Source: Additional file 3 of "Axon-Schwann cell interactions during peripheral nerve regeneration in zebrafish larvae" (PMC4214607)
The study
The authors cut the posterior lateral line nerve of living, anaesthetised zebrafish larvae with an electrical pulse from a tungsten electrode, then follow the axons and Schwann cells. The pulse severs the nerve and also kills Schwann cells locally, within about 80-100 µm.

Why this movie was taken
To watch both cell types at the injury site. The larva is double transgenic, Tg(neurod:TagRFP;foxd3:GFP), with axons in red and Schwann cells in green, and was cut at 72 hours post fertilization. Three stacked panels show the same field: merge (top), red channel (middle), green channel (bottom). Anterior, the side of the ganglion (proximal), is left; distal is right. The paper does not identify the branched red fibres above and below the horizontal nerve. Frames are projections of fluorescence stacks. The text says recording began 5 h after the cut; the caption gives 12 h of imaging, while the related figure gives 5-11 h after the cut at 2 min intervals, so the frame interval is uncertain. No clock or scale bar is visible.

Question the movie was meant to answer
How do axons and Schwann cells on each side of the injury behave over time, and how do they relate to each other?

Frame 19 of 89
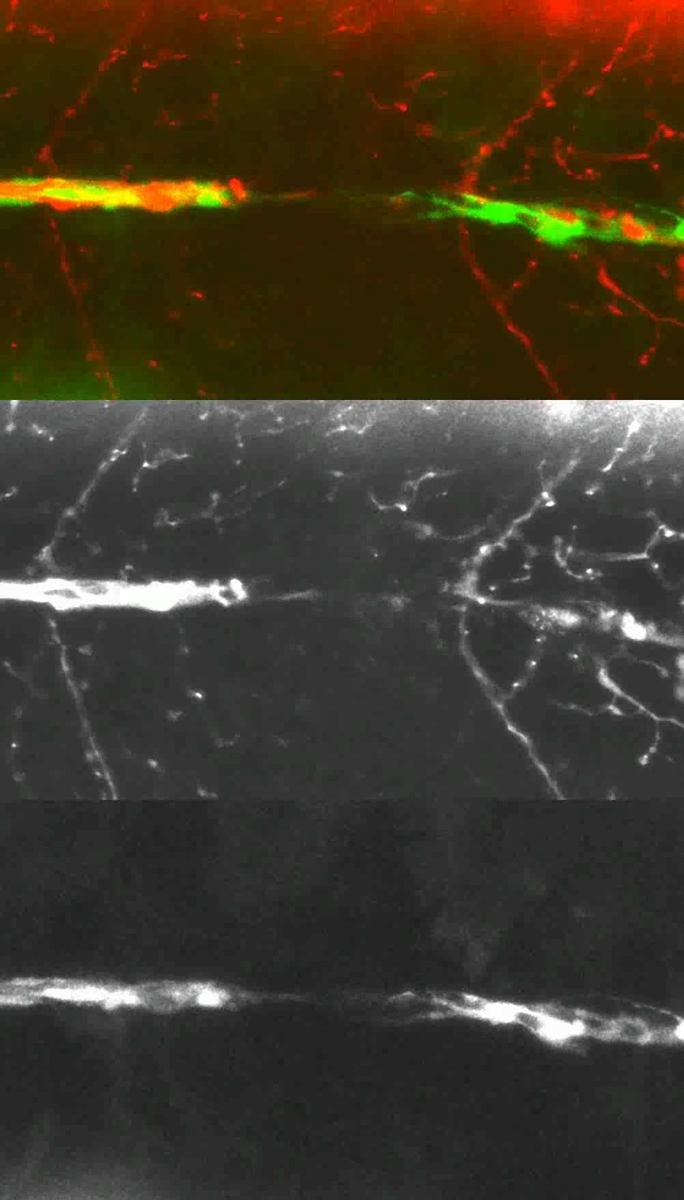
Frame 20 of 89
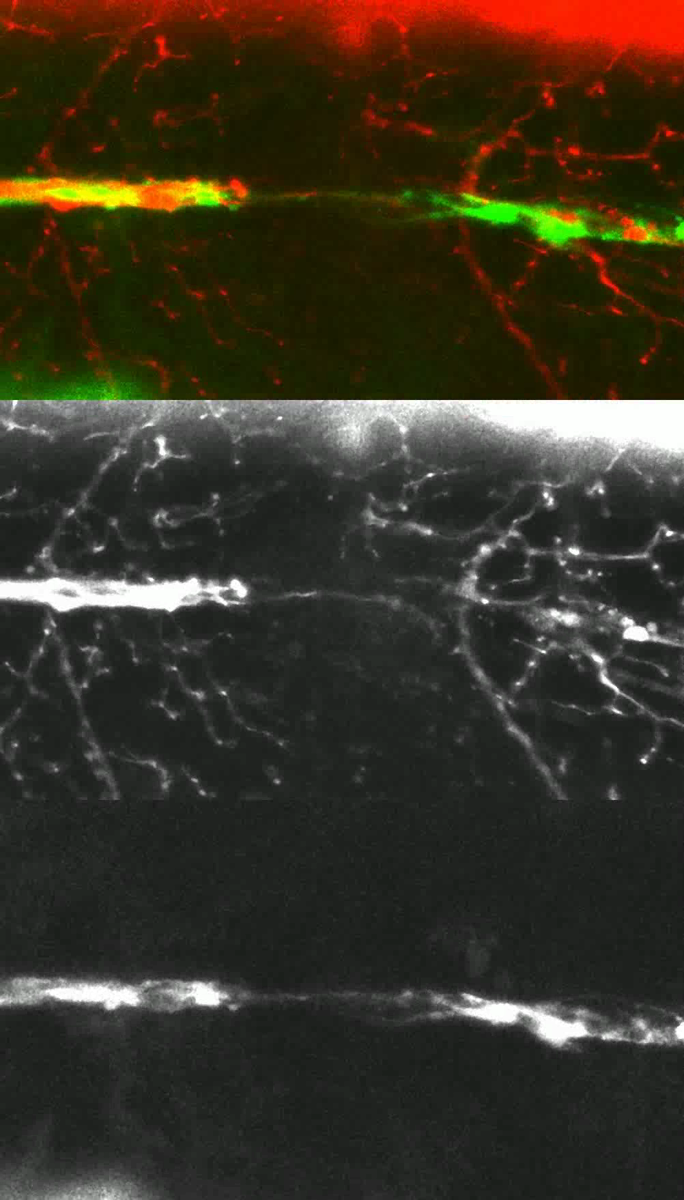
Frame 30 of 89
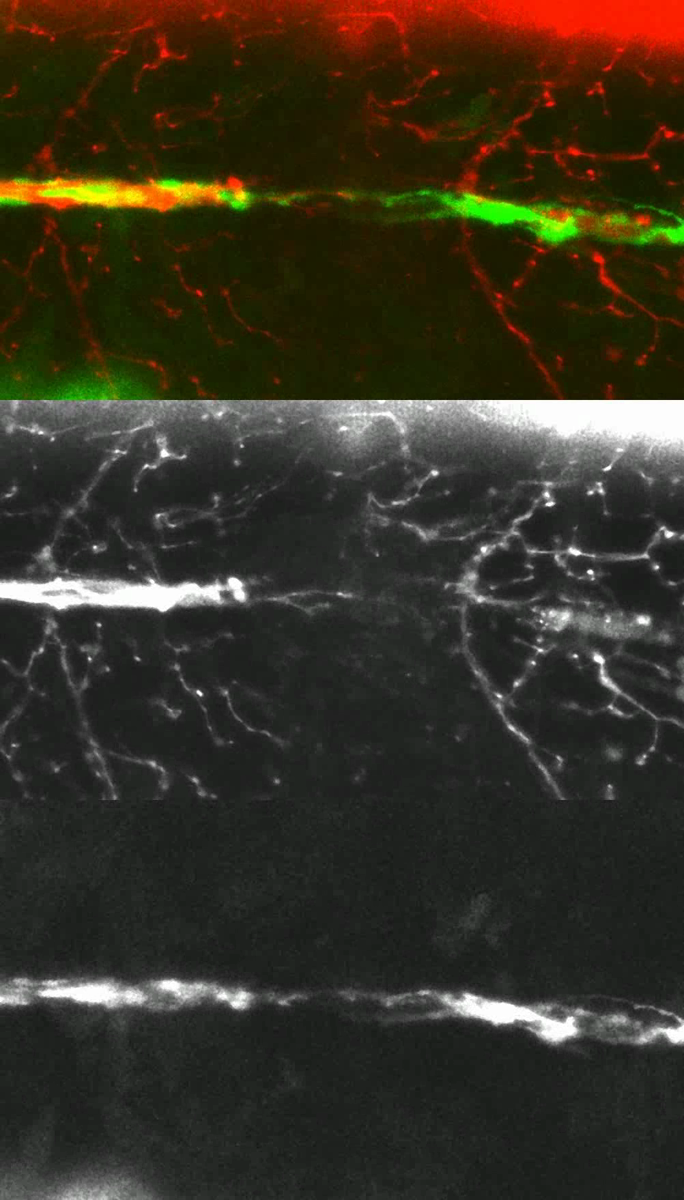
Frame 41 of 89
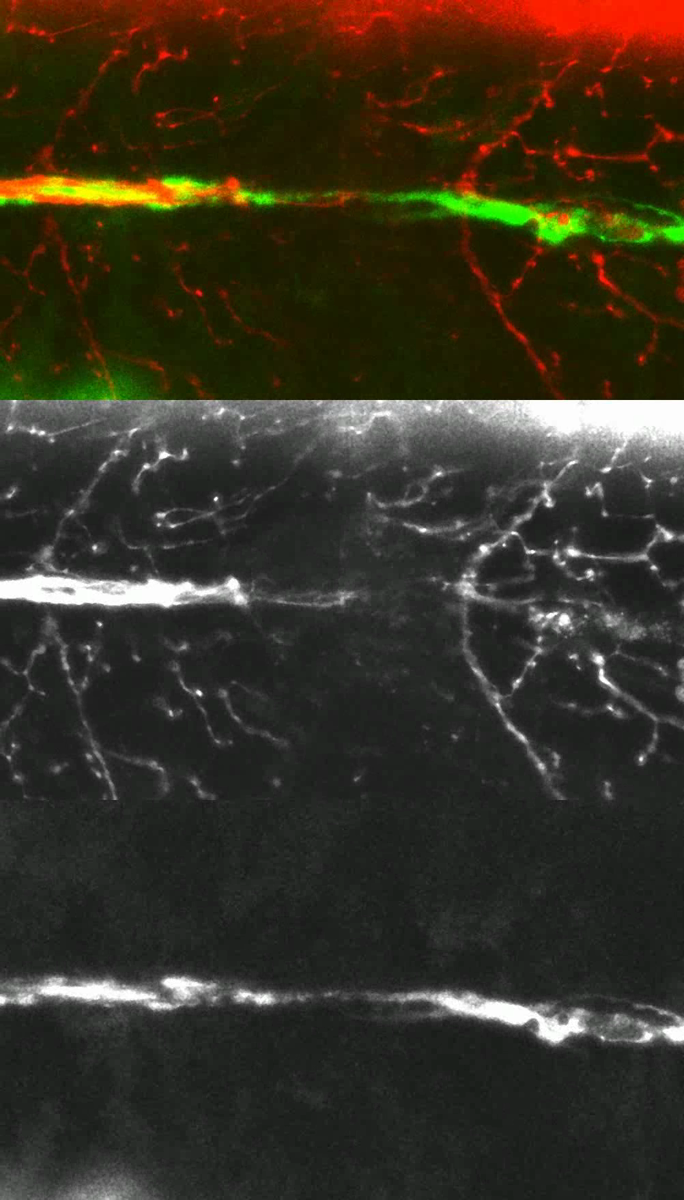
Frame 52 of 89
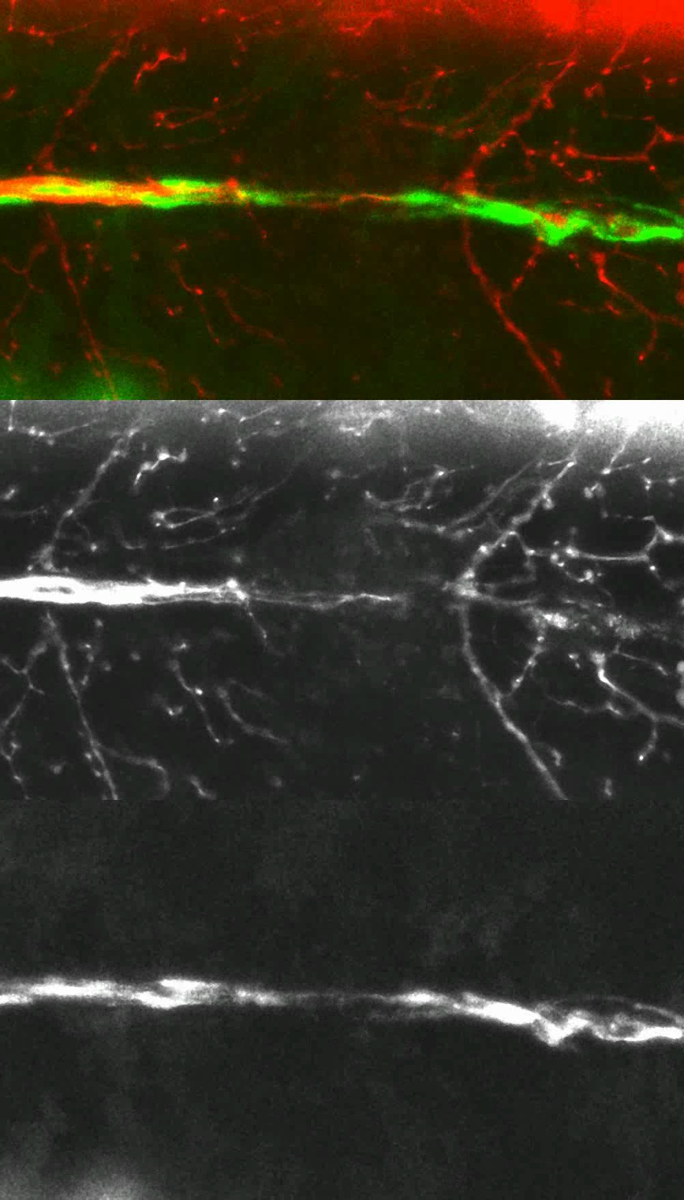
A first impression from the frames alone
A late-surviving distal axon remnant collapses suddenly into a diffuse TagRFP pool inside a GFP-bordered oval, which then shrinks. Frames: the largest TagRFP piece is compact through frame 28. By frames 30-31 it is dim, granular signal filling an elongated space, partly mixed with GFP, and by frames 36-43 the space is a smaller outlined oval. The strand leading distally is lost with it. Established: Wallerian degeneration has a lag followed by rapid fragmentation, and axons can break up asynchronously. Inference: either one axon reached the end of its lag long after its neighbours, or an already enclosed fragment ruptured in a phagosome-like space. The GFP mixed into the pool also allows for a leaky or dying Schwann cell. The long delay next to already fragmented axons is the unusual part.

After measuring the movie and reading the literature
A cut-axon remnant suddenly spreads and fades
In one fish larva, one bright leftover piece of a cut nerve fibre lost its compact form within two movie frames, spread into a dim pool among the Schwann cells and faded, by a mechanism that this movie cannot settle.

The mechanism cannot be tested here: it would need unsaturated stacks with membrane, lysosome and macrophage markers, and single labelled axons. What follows concerns one event in one larva.

After a nerve is cut, the part beyond the cut waits, breaks up and is eaten. Here most of the stump was already debris, but one large saturated red clump remained among the Schwann cells, meeting a distal strand in projection.

Its collapse is real. Saturated pixels fall 203, 37, 29 over frames 28-30, core pixels 447, 335, 60, with local change three to four times the median. Pixels beside the core brighten as it fades, and the summed signal at frame 30 is below every value of frames 20-29. Neighbouring fibres and debris hold steady. The residue becomes a small oval with a GFP rim.

Some measurements go against the simple story. Thresholded area was as large at 20-26 as after the collapse. The apparent conservation of signal at 28-29 lies within earlier fluctuation and is limited by saturation. The strand was already fading before frame 28 and some signal near it persists to 33. The clump had split and regrouped at 11-19.

I therefore give late axon breakdown about 50% and breakup of an engulfed mass about 33%. Beads on the strand at 21-24 and its earlier fading favour the first; changing clump shape and the GFP-rimmed residue favour the second.

A red-only moving body, missed in the first reading, lies outside the nerve at frames 27-33 and may have touched the clump at 26. It is probably a debris-carrying leukocyte (inference). The clump was still saturated after it left, a later close pass at 35-38 had no such effect, and early frames are too compressed for a base rate. One coincidence does not show a cause.

The paper says debris removal has concluded by 5 h. Its Figure 3, the same larva, shows the clump at 5, 6 and 6.5 h and not at 7.5 h, unremarked, placing the event near 7 h (inference).

The kind of event is known. Dying zebrafish axons turning diffuse, with motile cells taking up red, is reported; so are beading, distal-first breakdown and variation between axons in this nerve, and abrupt asynchronous breakdown in mouse. What is left is one late, frame-resolved example. The three other movies opened cannot test repetition.

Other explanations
(1) An already engulfed mass breaks up inside a Schwann cell or GFP-negative phagocyte (about 33%). For: clump changed shape earlier; cell-shaped pool; GFP-rimmed shrinking oval. Against: strand fades over the same period; no compartment marker.
(2) A visiting leukocyte removes or ruptures the clump (about 8% as main cause). For: 1 of 1 collapse follows, by 2-3 frames, a possible contact at frame 26. Against: the clump is still saturated at 27-28 when the body is already away; at least one later close pass (35-38) had no comparable effect on the remaining debris; identity and contact are not shown; frames 1-19 are too compressed for a fair base rate.
(3) Local defocus, movement out of the stack, or a strand from another fibre (about 6%). Against: neighbours stay bright and sharp, and nearby pixels brighten as the core falls.
(4) Dying or leaky Schwann cell (about 3%). For: pocket GFP falls 57.6 to 34.7 from 28 to 30. Against: this coincides with retraction of a process that had extended only at 25-28; GFP there was equally low (45-49) at 20-24 and the flanking cells persist to frame 89.

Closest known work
Nearest: PMC4109997 (opened): drug-killed zebrafish sensory axons become progressively diffuse, 'presumably due to loss of membrane integrity', and motile cells, mainly macrophages, accumulate red as they enter and leave the nerve. Same: diffuse red, red motile cells. Differs: chemical ablation, cranial nerves, gradual.
PMC3780720 (opened; same lab and nerve): lag about 3 h, clearance about 5 h, wide variation between axons, synchronous beading, distal-first fragmentation (n=6), leukocyte contact. Differs: fragments, not a pool; earlier.
PMC549193 (opened): mouse axons fragment abruptly and asynchronously after a lag.
PMC4457030 (opened): lateral-line Schwann cells phagocytose severed-axon debris quickly.
PMC10227080 (abstract only): glial phagosome maturation of axon debris in flies.
Left as new: one late (about 7 h), frame-resolved example of a large remnant turning diffuse after nerve transection.

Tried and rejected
Drift, bleaching, global focus, codec refresh and the contrast jump as causes: rejected. Thresholded area as proof of spreading: dropped, since earlier frames reach the same area. Speckle decorrelation as a test for free particles: 0.16 at 35-36 but too variable to read. Simultaneous loss of strand and clump: not upheld, the strand was fading earlier. Carry-away by the moving body: disfavoured, the clump is still saturated after it has left. GFP bleed-through as the pool: unlikely, GFP falls as the pool appears. Contact as trigger: not testable with one event. Other movies as controls: wrong stage and labels. My earlier wording that the clump was the last remnant and stable for two hours is withdrawn: other debris remains to frame 89 and the clump changed shape.

